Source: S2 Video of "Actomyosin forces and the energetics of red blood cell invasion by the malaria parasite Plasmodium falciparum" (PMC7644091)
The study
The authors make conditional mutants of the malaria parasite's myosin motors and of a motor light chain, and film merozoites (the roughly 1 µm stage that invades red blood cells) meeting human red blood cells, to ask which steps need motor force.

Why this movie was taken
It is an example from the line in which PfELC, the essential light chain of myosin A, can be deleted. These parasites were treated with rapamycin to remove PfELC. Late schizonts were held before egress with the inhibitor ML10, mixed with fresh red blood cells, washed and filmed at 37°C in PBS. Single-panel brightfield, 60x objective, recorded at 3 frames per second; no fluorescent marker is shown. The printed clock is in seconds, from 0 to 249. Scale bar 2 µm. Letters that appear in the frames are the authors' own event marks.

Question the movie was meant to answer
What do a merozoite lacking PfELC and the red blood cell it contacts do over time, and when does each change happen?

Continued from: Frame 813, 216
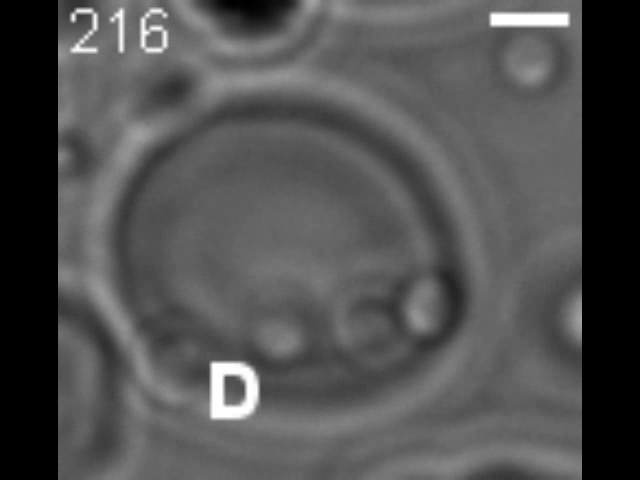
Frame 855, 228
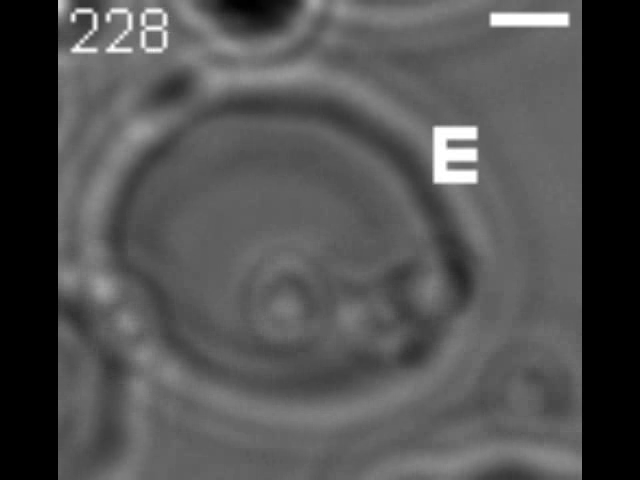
The red cell is probably starting echinocytosis, about 221 s after the A. At 220 the merozoite lodged at the right rim abruptly loses its sharp outline, and its partner shows only as a small bright point with a dark border, perhaps because both change height or tilt. By 224 to 226 the right rim straightens toward this pair, and by 228 it ends in a sharp corner with dark, puckered edges as the authors' E appears. I take E to mean echinocytosis. In other work, merozoites whose actin was blocked with cytochalasin D, or whose AMA1-RON2 junction was blocked, still triggered it, probably through rhoptry discharge (PMC4344246). Here it would suggest that secretion survives PfELC loss, although brightfield cannot show it. Earlier angular pinches reversed, so persistence or spread will matter; spicules do not yet cover the cell.

The lower-left merozoite is back at the host's edge by 220, so the bout at 216 was again reversible, and the D goes by 223. Small bright bodies then line the gap beside the neighbouring cell while the host margin bows inward there by about 0.4 µm, so I can no longer tell which is the marked parasite. The lower-margin merozoite shifts about 0.7 µm inward and defocuses after 226, perhaps carried by the changing host surface. No constriction shows entry.

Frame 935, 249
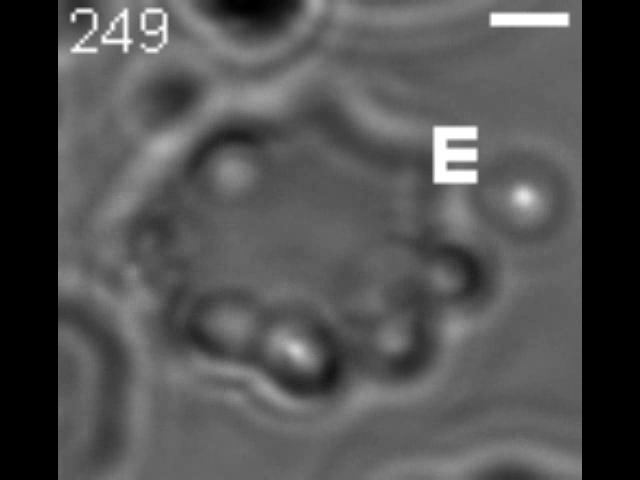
The red cell now undergoes full echinocytosis, so the corner seen at 228 was its start and not another reversible pinch. By 233 that corner rounds into a knob of about merozoite size, at the place where a merozoite had been lodged, so it may be the parasite, a host projection or both. By 238 to 242 the rim is polygonal and the lower margin scalloped. Rounded projections then line the lower rim, and by 249 the upper and left margins are crenated and drawn in by roughly half a micron, including places with no parasite held there. Visible neighbouring edges stay smooth, which argues against the PBS alone as the cause. A local parasite trigger probably spread through the whole host, perhaps by rhoptry contents expanding the outer leaflet or by loss of salt and water. Earlier work found host calcium probably unnecessary (PMC4344246).

The lower-margin merozoite probably remains among these knobs, but parasites and projections now look alike. I see no constriction or internalised parasite up to 242 s after the A. In this PfELC-deleted encounter, adhesion, reversible deformation and a late host response therefore survive while entry fails. Rhoptry secretion probably survives too; junction formation cannot be inferred, because echinocytosis also occurs when the AMA1-RON2 junction is blocked.

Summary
A merozoite normally grips a red cell through surface ligands, orients its apex, secretes rhoptry proteins to form a junction and pulls itself in with myosin A, whose lever arm PfELC supports. Here free merozoites met a smooth, round host from clock 0 to 6. One was marked as attached by 7 (A) and probably held the same lower-left site, rocking, until about 220, even as a refractile clump jostled it. From 114 the host deformed in bouts (D at 114 to 122, 153 to 161, 175 to 187 and 215 to 223). In the clearest, near 118, 178 and 217, this merozoite moved about a micron inward, the host margin bulged around it and the far rim shifted by 0.1 to 0.3 µm; all recovered within seconds, as an elastic spectrin-backed membrane would. Other merozoites clustered at the lower and right rim and bent it too. At 228 the right rim puckered into a corner beside a lodged merozoite (E), and by 249 rounded projections surrounded the cell: echinocytosis. I saw no constriction or internalised parasite.

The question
The movie answers it partly. Attachment begins at 6 to 7, with lasting contact clear from 16. Reversible deformation is marked from 114, about 108 s after A, and recurs until 223. Echinocytosis starts at about 228, some 221 s after A, and is extensive at 249. No entry is seen by then. Untreated parasites usually start entering within 9 to 13 s and finish in 10 to 11 s more (PMC4344246). The bouts coincide with movements of the lower-left merozoite, but the authors' marks do not name a parasite, and which one triggered echinocytosis is unclear. Apical orientation and rhoptry secretion cannot be seen; echinocytosis suggests secretion but not a junction, since it also occurs when the AMA1-RON2 junction is blocked (PMC4344246). In the companion movie of a parasite lacking myosin A, a merozoite stays attached for about 108 s with no visible host deformation before echinocytosis. That contrast hints at residual force without PfELC, but single encounters cannot prove it. Near-complete loss of invasion without PfELC is shown elsewhere (PMC7553781).

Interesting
1. Several merozoites gather on one host and regroup before echinocytosis. Their contacts might add up, or one parasite might act alone. I'm moderately sure of the gathering, unsure of cooperation. Placing single versus multiple merozoites with optical tweezers, and scoring deformation and echinocytosis, would test it.

2. The host edge at the lower-left contact moves in bouts, near 118, 127, 144, 157, 178, 197 and 217, some of them unmarked. Weak residual strokes could pull and slip, or adhesion alone could wrap and peel. Cytochalasin D largely removes strong deformation (PMC4344246), yet simulations show passive adhesion can bend the host (PMC7269671). The reversals are secure, though host rocking may contribute; the cause is open. Comparing bout rate and size with and without cytochalasin D or myosin A, with fluorescent membrane imaged in 3D, would separate these.

3. Echinocytosis begins beside lodged parasites and reaches distant margins within about 20 s, without visible entry. Rhoptry contents in the host membrane or salt and water loss may spread the response; host calcium was judged probably unnecessary in earlier work (PMC4344246). I'm confident of the spread, less so of the trigger. A rhoptry secretion marker, a Gardos channel blocker and the AMA1-blocking R1 peptide would test each step.

